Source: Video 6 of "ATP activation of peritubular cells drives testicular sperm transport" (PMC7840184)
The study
The authors examine the smooth muscle-like peritubular cells (TPCs), a single flat layer in the wall of the seminiferous tubules, in culture, in isolated tubules and in living mice. They test how these cells respond to extracellular ATP and whether they have a role in moving tubule contents.

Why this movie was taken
It is part of the in vivo description of unstimulated tubules; no ATP is applied. The testis of an anaesthetised adult SMMHC-CreERT2 x Ai95D male, blood supply intact, lies in a 35°C saline chamber. After tamoxifen, the calcium sensor GCaMP6f is expressed in TPCs; this driver also labels vascular smooth muscle. Multiphoton time-lapse at about 2 Hz, single panel, field 591 x 591 µm containing three seminiferous tubules. Colour shows GCaMP6f ΔF/F: dark/blue low calcium, red high. Scale bar 100 µm. No clock is printed; a 'real time' label is present in the last frame but not the first, so playback speed may not be constant.

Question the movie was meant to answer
What does calcium in the tubule walls do over time in the living testis without stimulation, and where?

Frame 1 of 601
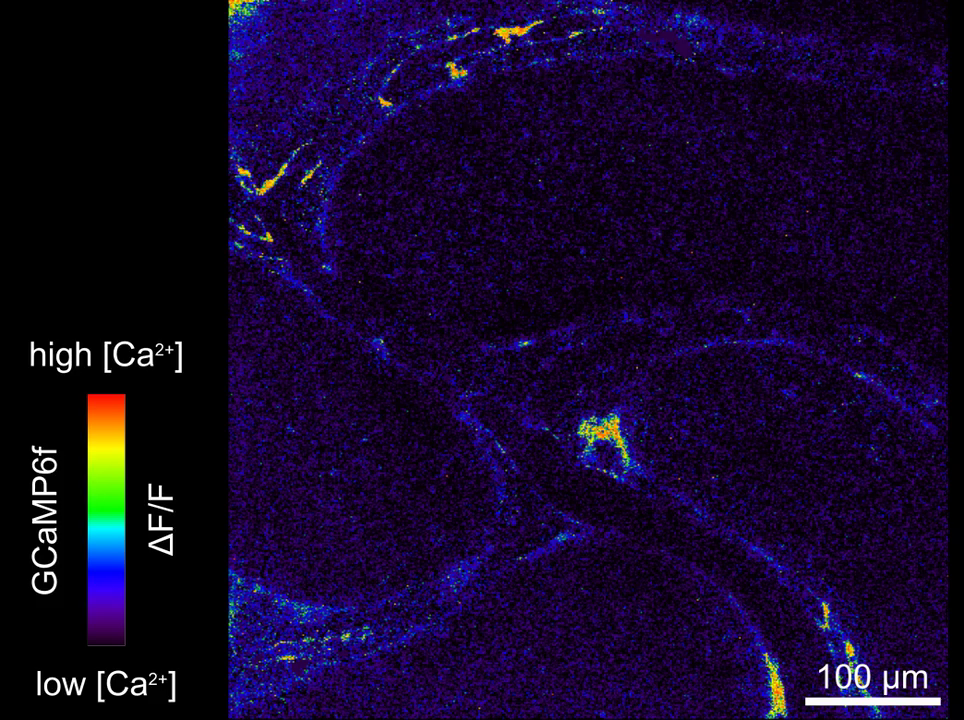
The seminiferous tubules, cut here in optical section, produce sperm in an epithelium of Sertoli and germ cells. Around each tubule lies a single flat layer of peritubular cells (TPCs), containing smooth muscle-type actin and myosin. In smooth muscle generally, a rise in cytosolic calcium activates calmodulin and myosin light chain kinase, so a calcium rise in TPCs could tighten the wall. Newly released sperm cannot yet swim effectively, so wall contraction is a plausible way to move them. With blood supply intact and no ATP added, the recording asks whether the wall generates calcium signals on its own.

At this moment most of the TPC layer is quiet: GCaMP6f traces the walls as thin, low-calcium arcs, and the broad tubule interiors stay dark because their epithelium lacks the sensor. A few short wall segments are high, notably in two facing walls near the scale bar, so any raised calcium is local rather than along whole tubules. Other bright patches lie in the interstitium; the looped one between tubules may be smooth muscle around a small vessel, which the driver also labels, or interstitial cells with their own fluorescence. One frame cannot separate brief transients from steadily bright cells, or show whether the signals spread or the wall contracts.

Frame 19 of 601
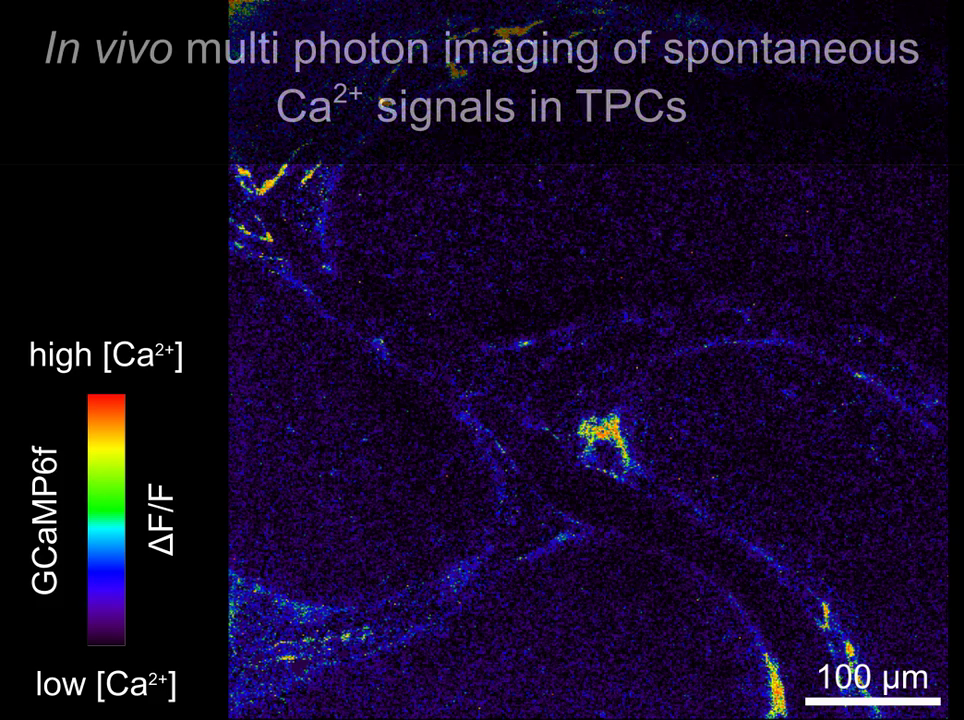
The testis gives no new information here, because the recording is still held on its first image. Even the random speckle inside the tubules repeats exactly, which live imaging would not produce, so probably no biological time has passed. The unchanged high-calcium segments in the facing walls and the interstitial loop therefore cannot be taken as sustained calcium elevation or steady tone. Likewise, the TPCs along the upper tubule have not lowered their calcium; the title panel fading in over them dims their signal.

Whether these patches are brief transients in single TPCs, waves passing between neighbours or persistently bright cells remains open. Separating these needs frames in which the signal moves: a TPC transient should rise and decay over seconds, and a wave should reach adjoining wall segments in sequence.

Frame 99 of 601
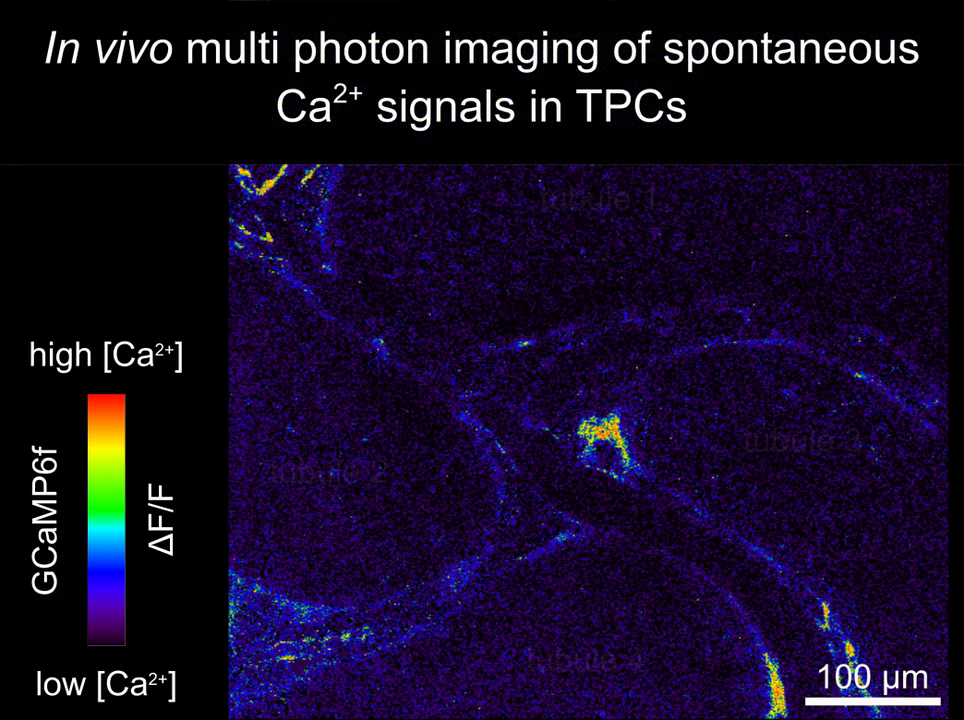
The testis still shows no new physiology, because the recording remains held on its opening image: the speckle inside the tubules and every high-calcium patch are unchanged. Neither sustained calcium nor an absence of transients can be inferred from this stretch.

The faint tubule labels now fading in do help with the anatomy. They mark four profiles, one more than the three tubules described, though one tubule can coil through the plane twice. The two high-calcium segments near the scale bar border differently labelled profiles, so they belong to separate TPC layers facing each other across a thin strip of interstitium. Cell-to-cell spread within one sheet would therefore not readily link them. If they turn out to rise together, a diffusible signal in the interstitium or a nearby vessel would be a better guess; independent activity in each wall is equally possible until the recording runs.

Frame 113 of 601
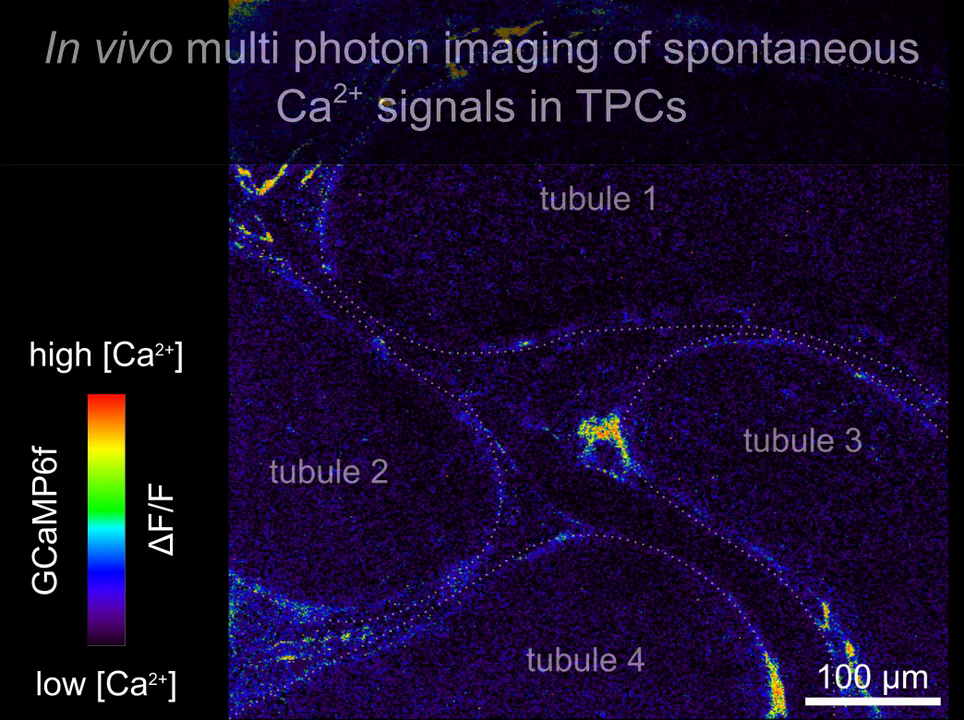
The testis has still not advanced: the speckle and every high-calcium patch repeat, so the TPCs show neither a new transient nor proven sustained calcium. The patches emerging around the upper margin of tubule 1 are being uncovered as the title fades, not switching on.

The dotted tubule outlines do help assign signals to cell types. The high segments near the scale bar lie on or close to the walls of tubules 3 and 4, consistent with TPCs. The streaks between tubules 2 and 4, and those in the corner between tubules 1 and 2, lie outside the outlines. They may be vascular smooth muscle, or interstitial cells and fibres with their own fluorescence, which need not report calcium at all; a wall cut obliquely could also look similar. The interstitial loop is less certain than I first suggested: it abuts the end of tubule 3, and one limb follows that wall, so TPCs may contribute. Timing once the recording runs may help separate them.

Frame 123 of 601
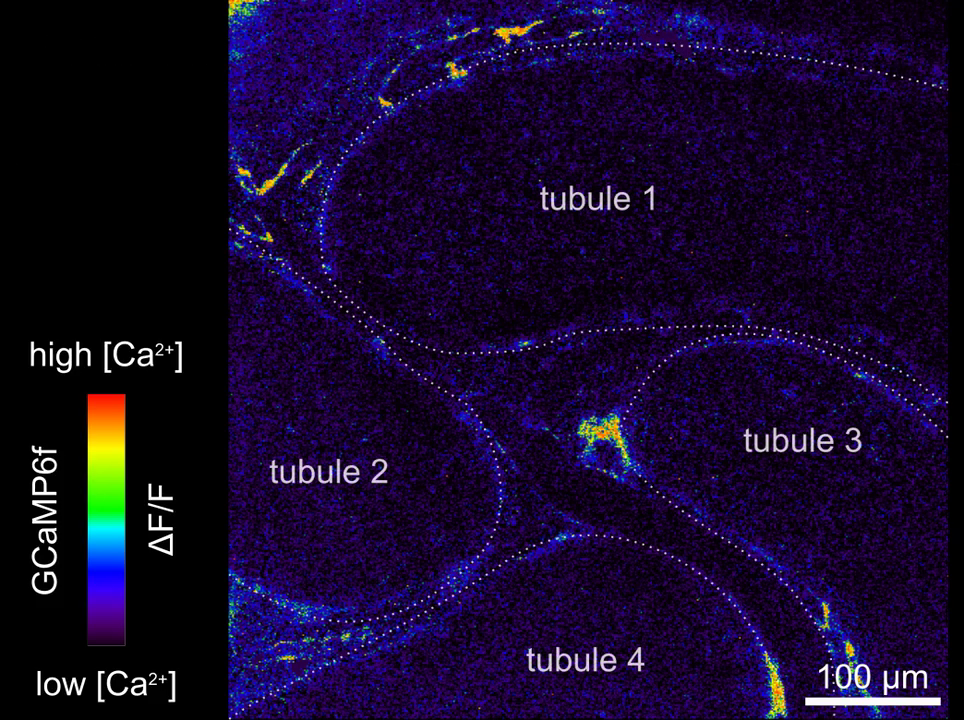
The testis is still held on its opening image, with every patch and the speckle repeating, so the TPCs have neither fired nor fallen silent. The title has now cleared, exposing the upper wall of tubule 1 and completing the starting map. Two small high-calcium spots sit on or against that tubule's outline and are reasonable TPC candidates. The larger streak above them lies roughly 15 µm outside it, so it is probably a vessel or a neighbouring structure, though an obliquely cut wall remains possible.

One refinement to my earlier options: because the display is ΔF/F, a cell that is steadily bright should largely cancel out if the baseline comes from its own recording. That slightly favours calcium caught above baseline in these patches, but the baseline method is not stated, and small tissue movements can also leave bright edges. Only their time course can decide.

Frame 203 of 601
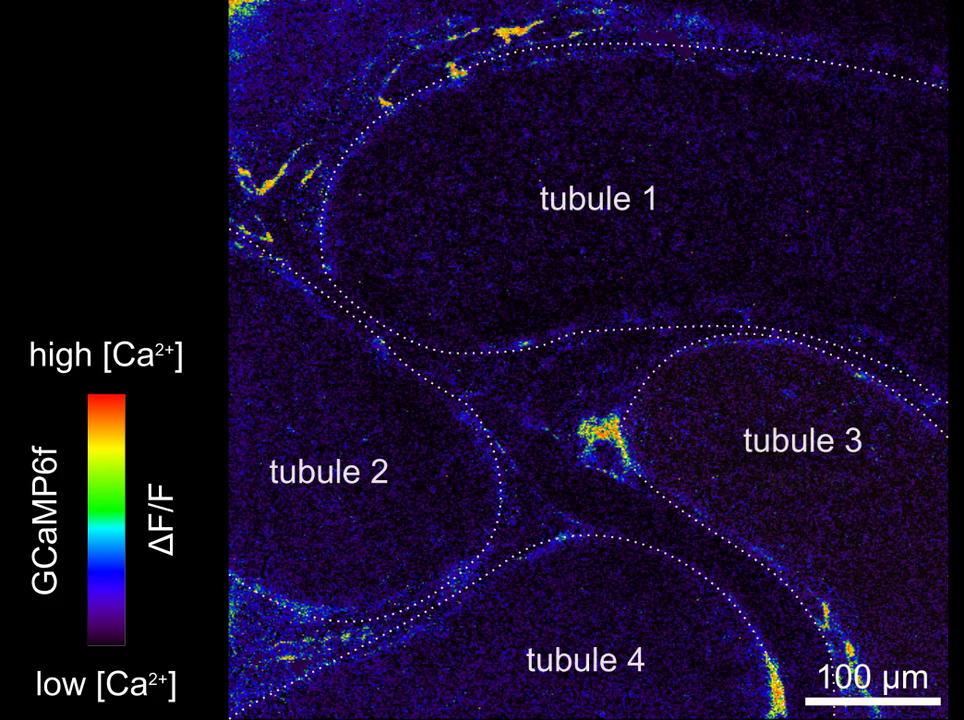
The testis is still held on its opening image, so no calcium event has occurred in the TPCs or vessels: the wall segments of tubules 3 and 4, the patch between the tubules and the background speckle all repeat unchanged.

The faint tint now filling tubule 3 should not be read as its epithelium raising calcium. Sertoli and germ cells should not carry the sensor with this driver, and the tint stops at the drawn outline while the speckle beneath it is unaltered. It is most likely shading added to single out this tubule, and may anticipate activity or movement there.

If so, the TPCs of tubule 3 are the ones to follow once the recording runs. A calcium rise in its wall followed by inward movement would suggest contraction, whereas movement without a preceding rise would point to passive displacement by neighbouring tubules, breathing or pulse.

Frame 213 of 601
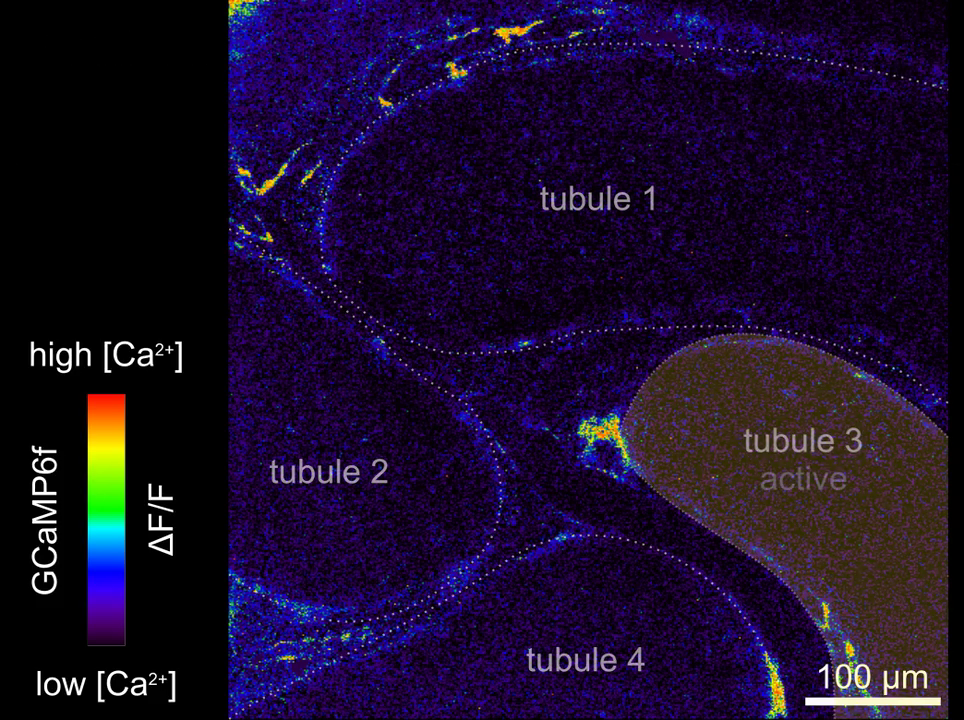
The testis is still held on its opening image, so the TPCs have produced no new calcium signal: the wall segments, the interstitial patch and the speckle inside the tubules all repeat. The deepening tint in tubule 3 is now confirmed as annotation, because the word "active" appears with it while the other labels dim.

That label is the authors' verdict on the recording, not something the TPCs have shown yet. It does suggest that activity is local to certain tubules or stretches rather than shared by every wall in the field. If so, a purely systemic trigger, such as a blood-borne signal reaching all tubules, would explain it poorly; a cue from within the tubule, or differing TPC excitability, would fit better. Tubule 4 is the useful comparison: its wall also holds a high-calcium segment at the start, yet it is not marked here, so starting brightness alone may not predict activity.

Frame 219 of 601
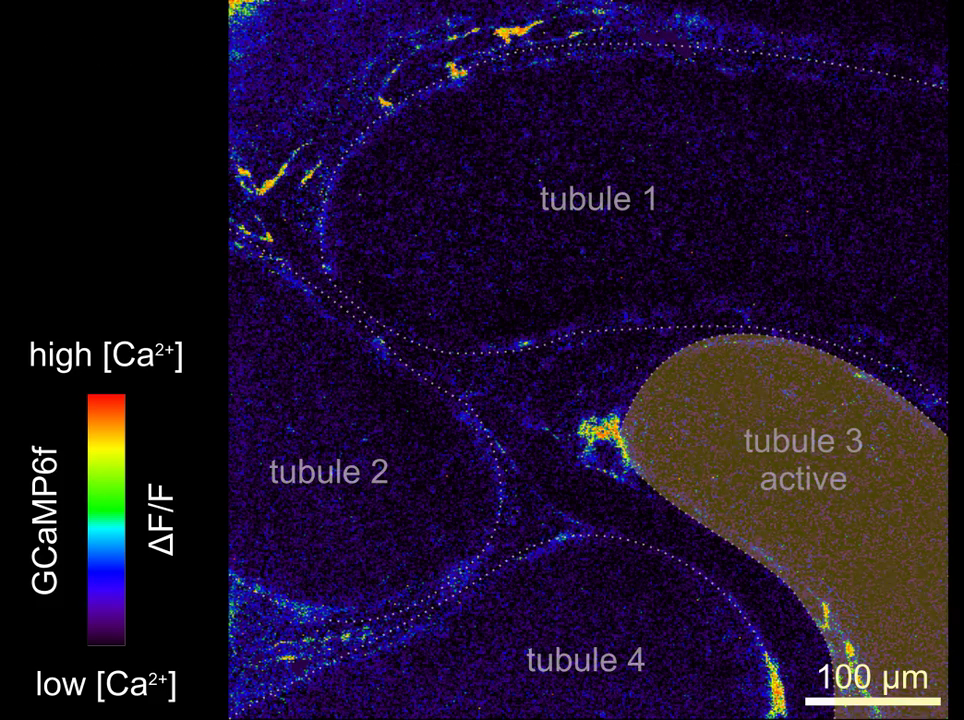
The testis is still held on its opening image, so the TPCs of tubule 3 have not become more active. Only the shading and the "active" label have strengthened, while the wall segments, the patch at the tubule's end and the speckle are unchanged.

At this starting point most of tubule 3's wall is low in calcium, apart from a small spot facing tubule 1 and the brighter segments near the scale bar. Whatever earned the label is therefore not a high signal along the whole wall at the outset, and probably develops later. The segments near the scale bar lie roughly 10–15 µm inside the drawn outline. Since the epithelium should lack the sensor, they are most likely TPCs in an obliquely cut wall, or the outline is only approximate there. Small offsets from the outline therefore cannot by themselves separate TPCs from vessels.

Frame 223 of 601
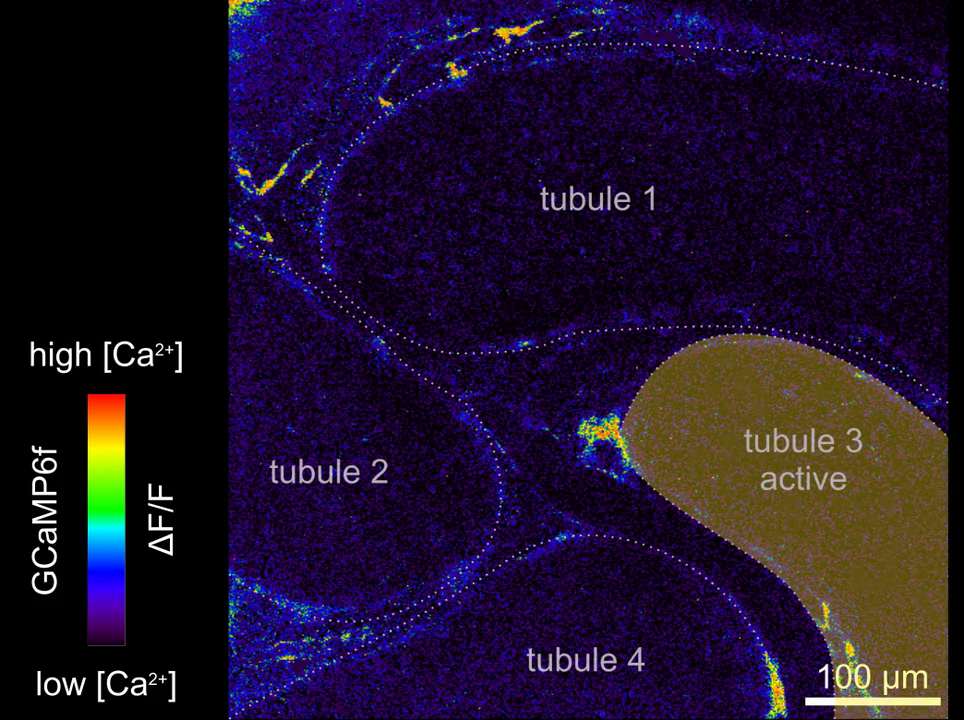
The testis is still held on its opening image, so the TPCs have neither raised nor lowered their calcium: the spot on tubule 3's wall facing tubule 1, the segments near the scale bar and the patch at the tubule's end all repeat. Only the shading over tubule 3 has deepened slightly, and it now partly veils weak signal along that wall, so faint TPC calcium there should not be judged until the shading clears.

This stretch adds nothing about whether the wall of tubule 3 fires, spreads a wave or contracts. The "active" label remains the authors' claim, still to be tested against the running recording.

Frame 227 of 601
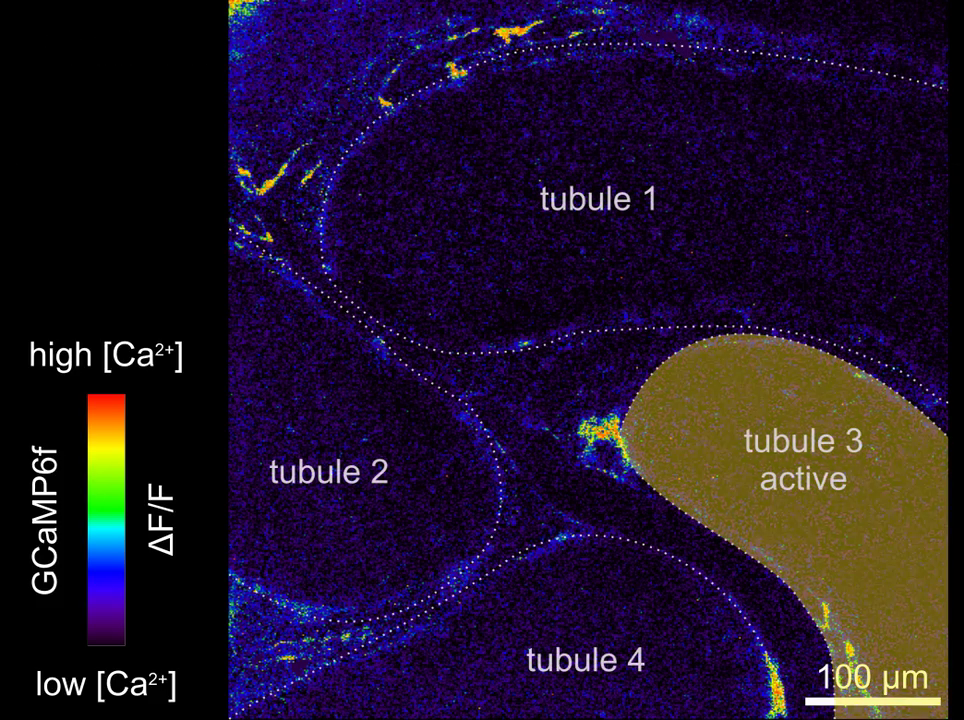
The testis is still held on its opening image, so the TPCs have not changed their calcium: the small spot on tubule 3's wall facing tubule 1, the high segments near the scale bar and the patch at the tubule's end keep the same shape and level, and the speckle repeats. Only the shading over tubule 3 and the lettering have strengthened.

Because the names of tubules 1, 2 and 4 now brighten together with "active", their earlier dimming should not be taken to mean that the authors judged those walls silent; only the shading and the word single out tubule 3. Whether the TPCs of the other tubules stay quiet therefore remains as open as whether those of tubule 3 fire, and both need the running recording.

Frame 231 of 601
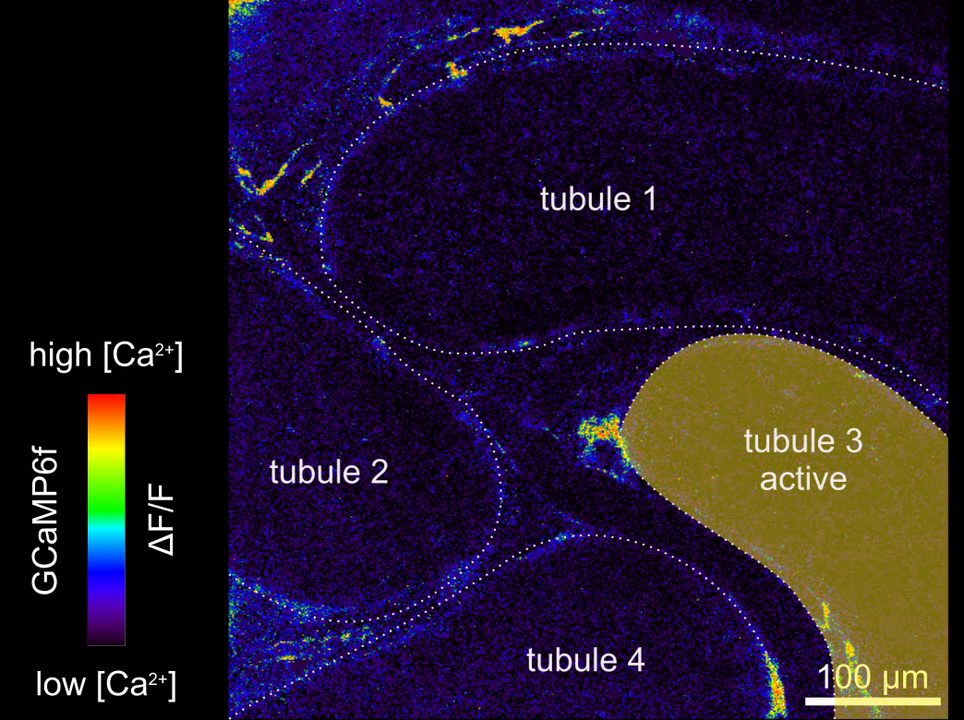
The testis is still held on its opening image, so the TPCs have neither fired nor relaxed. The spot on tubule 3's wall facing tubule 1, the segments near the scale bar, the patch at the tubule's end and the speckle all repeat, while the shading over tubule 3 and the lettering strengthen a little further.

The uniform strengthening across tubule 3, right up to its drawn outline, is again annotation. A real calcium rise in this preparation should appear along the thin TPC layer at the tubule's edge, not through the epithelium. Whether that wall goes on to produce transients, and whether any of them spread or tighten the tubule, remains untested.

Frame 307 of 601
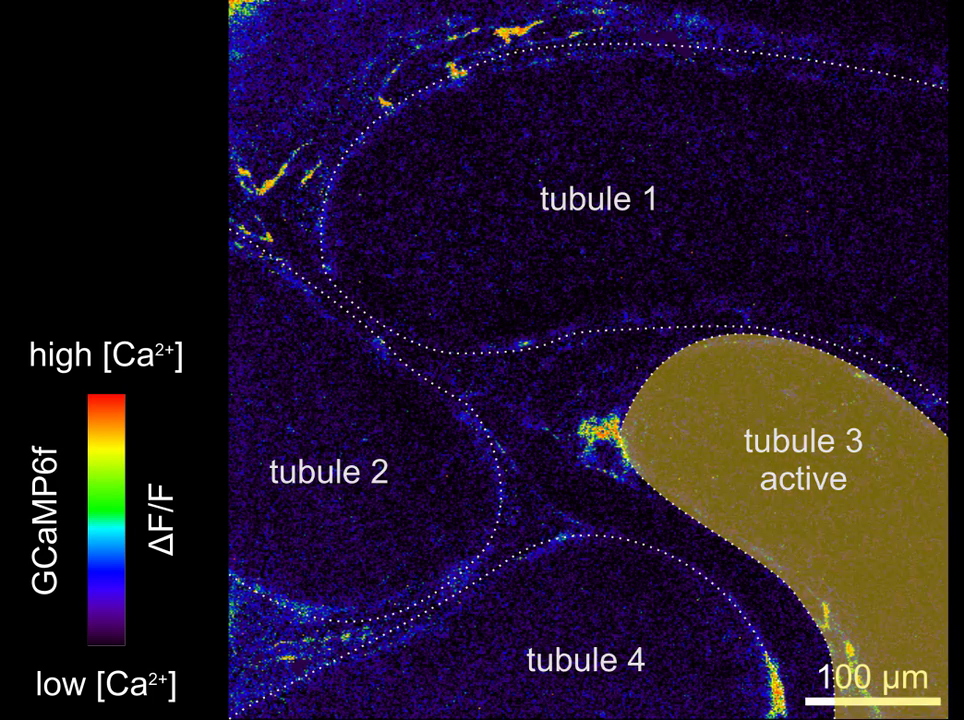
The testis is still held on its opening image, so the TPCs have had no biological time in which to fire, spread a signal or contract. The spot on tubule 3's wall facing tubule 1, the segments near the scale bar, the patch at the tubule's end and the speckle all repeat. The shading over tubule 3 and the lettering reached full strength and have now begun to fade, probably ahead of the running recording.

As the shading clears, weak signal along tubule 3's wall will gain contrast without any rise in TPC calcium. A genuine transient would have to exceed the level this wall showed before it was shaded, and then decay. More than half of the movie has passed without a calcium time course, so whether tubule 3 is more active than its neighbours still rests on the authors' label alone.

